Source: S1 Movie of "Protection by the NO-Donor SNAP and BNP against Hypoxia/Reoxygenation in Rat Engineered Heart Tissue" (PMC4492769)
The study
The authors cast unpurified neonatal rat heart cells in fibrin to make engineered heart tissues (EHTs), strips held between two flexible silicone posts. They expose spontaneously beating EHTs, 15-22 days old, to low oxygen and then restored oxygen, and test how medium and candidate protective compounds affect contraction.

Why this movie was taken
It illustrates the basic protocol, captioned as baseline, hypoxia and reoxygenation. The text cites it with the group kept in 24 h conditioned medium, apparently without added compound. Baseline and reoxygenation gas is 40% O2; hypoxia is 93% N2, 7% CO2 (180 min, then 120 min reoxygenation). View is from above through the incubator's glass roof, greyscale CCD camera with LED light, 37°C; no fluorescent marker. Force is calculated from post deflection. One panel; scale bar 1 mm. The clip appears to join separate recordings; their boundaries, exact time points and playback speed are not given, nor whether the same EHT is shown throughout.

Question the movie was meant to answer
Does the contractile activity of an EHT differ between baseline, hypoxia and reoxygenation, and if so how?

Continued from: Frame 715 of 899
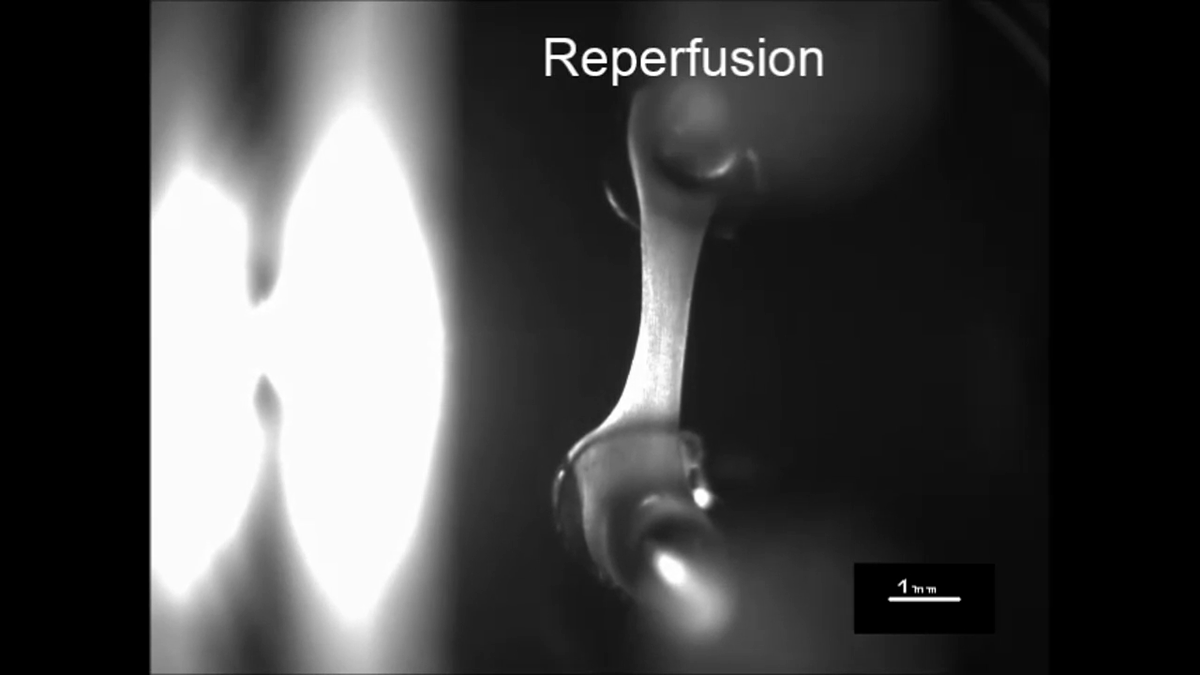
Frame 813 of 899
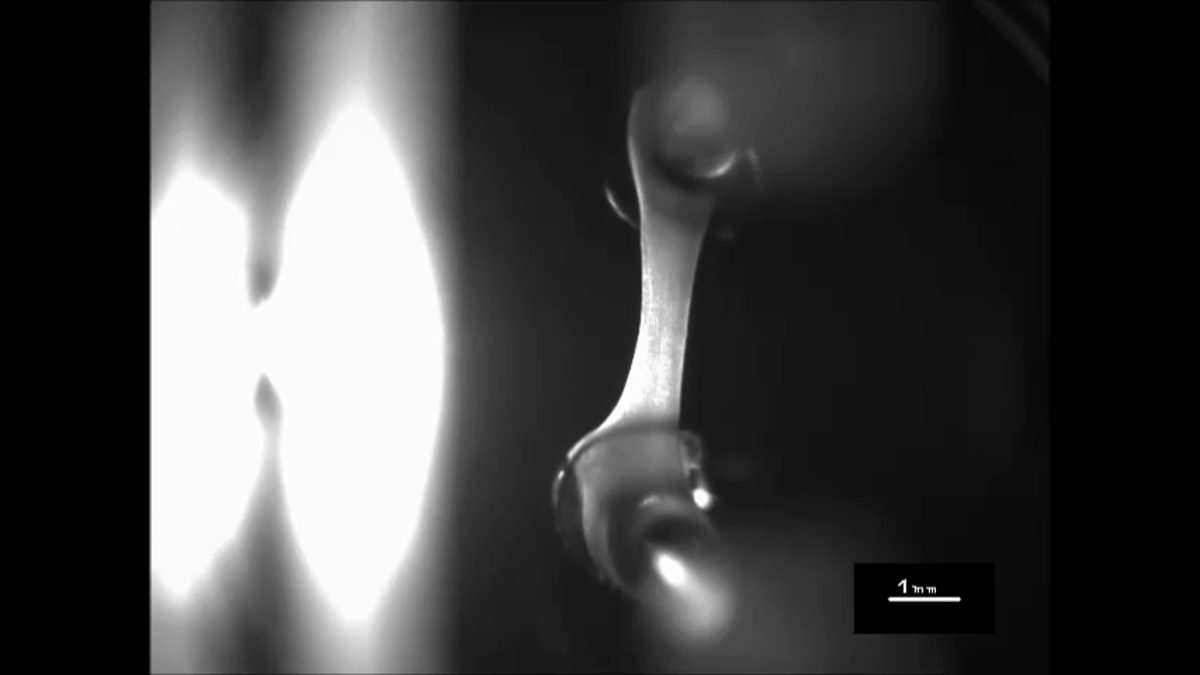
The muscle strip remains mechanically quiet after reoxygenation: neither end moves by more than about 0.02 mm up to now. It has been silent for over 200 frames since 601, time for about 25 beats at the baseline pace, and a twitch lasts long enough that none was missed. The phase label has gone, but the unchanged view gives no sign of another recording.

Restored oxygen is therefore not visibly enough so far to restart coordinated pumping. Pacemaking, conduction, calcium cycling or the myofilaments could each be the failing step, and stillness cannot separate stunned from dead myocytes or from healthy ones between bursts. The constant resting length and intact anchorage show no progressing hypercontracture or tearing in this clip. Because its time within the 120 min is unknown, later recovery remains possible.

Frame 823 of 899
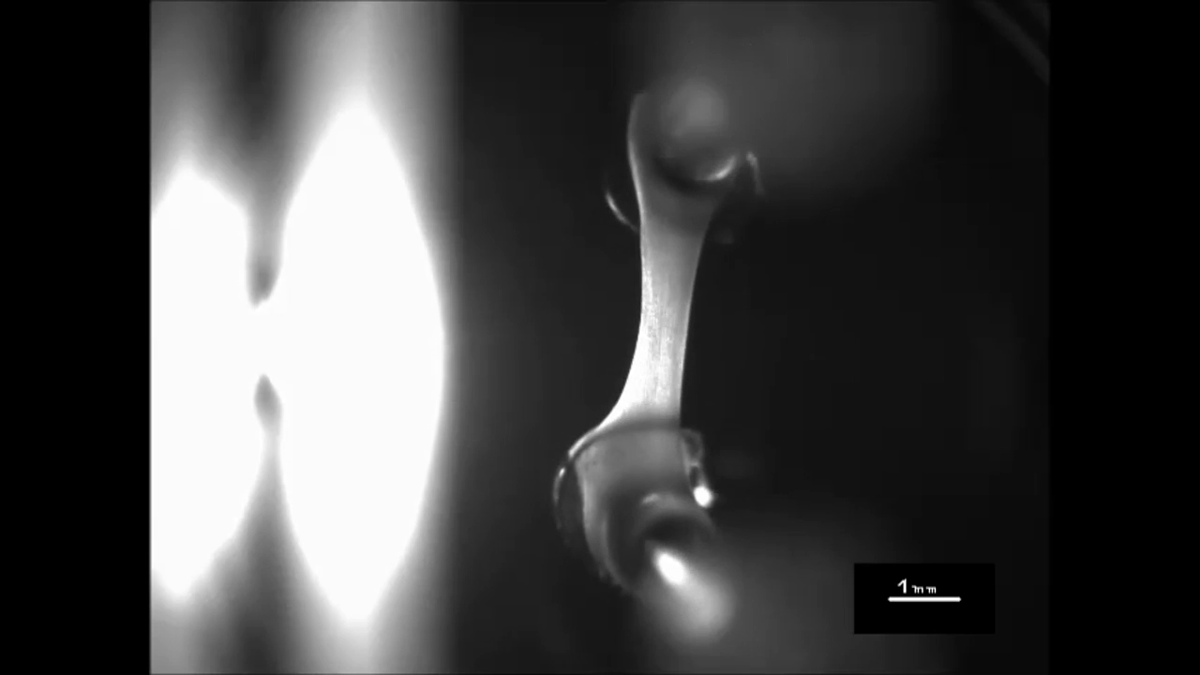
The muscle strip contracts during reoxygenation for the first time: it is still at resting length at 817, shortens by at least 0.4 mm in total near 820 to 821, and has almost fully re-lengthened by 823. Opposed movement of the two ends with a fixed background shows active shortening. The long quiet stretch before it was real, so a tissue that looked inactive held excitable, force-producing cells.

Enough surviving myocytes must be excitable, coupled and able to build force, and this probably reflects renewed respiration restoring ATP and ion gradients. The twitch is about as brief as at baseline. That implies calcium removal and cross-bridge detachment also work at near-normal speed, arguing against severe slowing of relaxation or hypercontracture.

The shortening is roughly 70% of a baseline beat. Either each myocyte pulls less, or fewer take part, as would follow from partial stunning or loss of some cells. One beat after so long a silence points to scarce pacemaker firing or failing spread of the impulse as the main limit here, though it could also open a new run of beats.

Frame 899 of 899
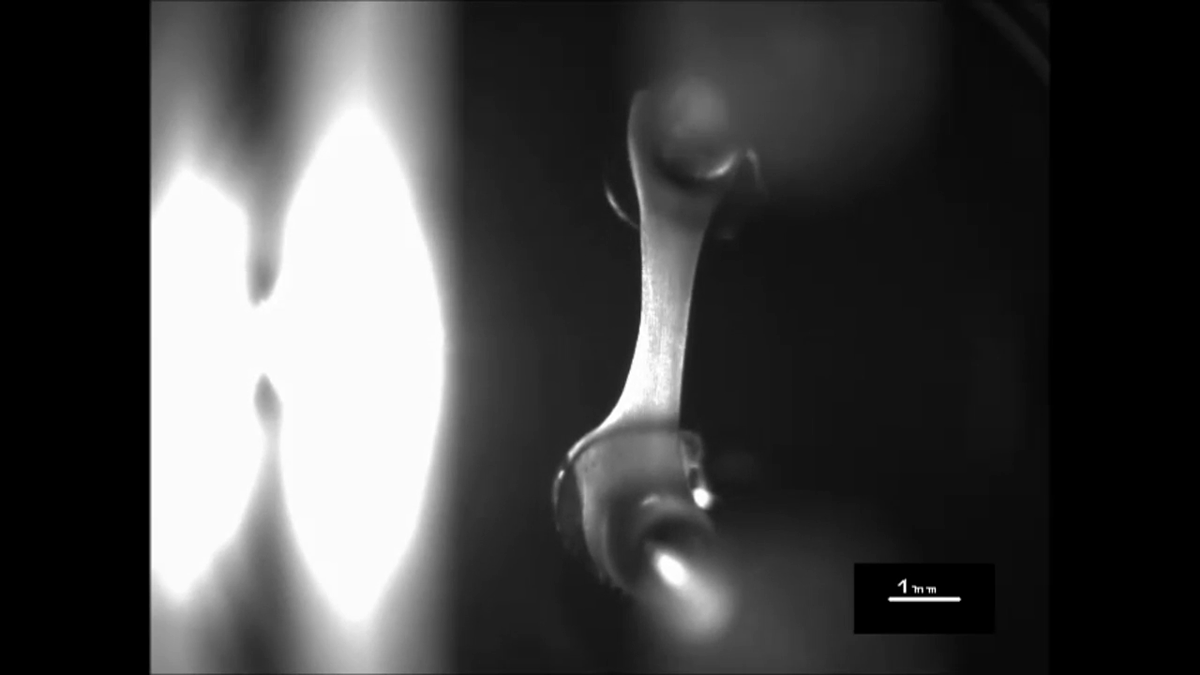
The muscle strip now beats repeatedly but slowly. After the beat near 820 it re-lengthens fully within a few frames, then contracts again near 851 and 879 and rests at 899. The beats come about 28 to 31 frames apart, more than three times the baseline interval. Each shortens the strip by about 0.42 mm, near 70% of baseline, and the three are alike, so force is steady but reduced.

The strip returns after each beat to within 0.01 mm of its earlier resting length. Calcium removal and cross-bridge detachment therefore keep up, and no hypercontracture develops.

The strip thus beats fast at baseline, is silent under hypoxia, and after a long quiet stretch in reoxygenation resumes slow, coordinated beats. Contractile silence was at least partly reversible. Rate is more reduced than twitch size, which suggests that pacemaking lags behind force generation, perhaps while ion gradients or metabolism normalise; lost pacemaker cells or impaired conduction are alternatives. In comparable rat EHTs, force recovered to about 64% of baseline after 90 min of hypoxia (PMC7565486), so a partial return is plausible. Post deflection reports force, but three beats in one strip, at an unknown time, do not fix the final extent of recovery.

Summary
An EHT is a small strip of heart muscle: coupled cardiomyocytes fire spontaneously, calcium activates their sarcomeres, and the strip pulls two elastic posts together; the posts then re-stretch it. Oxygen reaches the cells only by diffusion, and respiration normally supplies most of the ATP. Real times are unknown, so frame numbers are given.

At baseline (1-299) the strip starts from rest and beats about 35 times, 8 to 9 frames apart, shortening by about 0.6 mm (roughly 0.3 mm at each end) and nearly fully re-lengthening each time. In the hypoxia recording (301-599) it stays long and does not beat at all. In the reoxygenation recording (601-899) it is silent until 817, then beats near 820, 851 and 879, 28 to 31 frames apart, each time by about 0.42 mm. Twitches are about as brief as at baseline and relaxation is complete. Enough myocytes therefore remained excitable, coupled and able to generate force. Low ATP, raised phosphate, acidity or altered potassium currents could cause the silence; the movie cannot choose among them.

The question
Yes, contractile activity differs between the three recordings. Beating is fast and regular at baseline (35 beats), absent under hypoxia (none) and partly restored after reoxygenation (three beats, all in the last third). When it returns, the beat interval is more than three times the baseline one and the shortening is about 70% of baseline, so both rate and force are reduced. Beats were not missed, because each lasts several frames.

That low oxygen caused the silence is likely but not proven by this clip. Rat EHTs studied elsewhere beat in bursts with quiet periods of 30 to 40 s (PMC4160570), probably longer than each recording here, and there is no time-matched normoxic strip. Unknown recording times and playback speed, and one probable EHT, also leave absolute rates and the final extent of recovery open.

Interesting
1. The hypoxic strip appears roughly 0.3 mm longer than the resting strip in frame 1, and after reoxygenation it is about 0.07 mm shorter again at rest. Oxygenated muscle may keep some resting tone that hypoxia removes and reoxygenation partly restores. Confidence is low, because the viewpoint changed at the first cut and may have tilted slightly at the second. Record continuously with a fixed camera and compare resting length with a myosin inhibitor such as blebbistatin.

2. After reoxygenation, beat rate falls to about a third of baseline while shortening stays near 70%, and a long silence precedes the first beat. Pacemaking or conduction may recover more slowly than force generation. Confidence is low to moderate, from three beats; a naturally paused burst rhythm could give part of the pattern. Record for several minutes, then pace the EHT electrically while mapping voltage and calcium: strong paced twitches would point to pacemaking, and local activation without spread to conduction.

3. The strip shows no progressive shortening in the hypoxia clip and only a very small change in resting length after reoxygenation. Glycolytic ATP may prevent rigor, and calcium overload may be too mild for hypercontracture. Confidence is moderate for these clips, low for the mechanism. Follow resting force throughout, with glycolysis blocked, alongside ATP, calcium and cell-death assays.

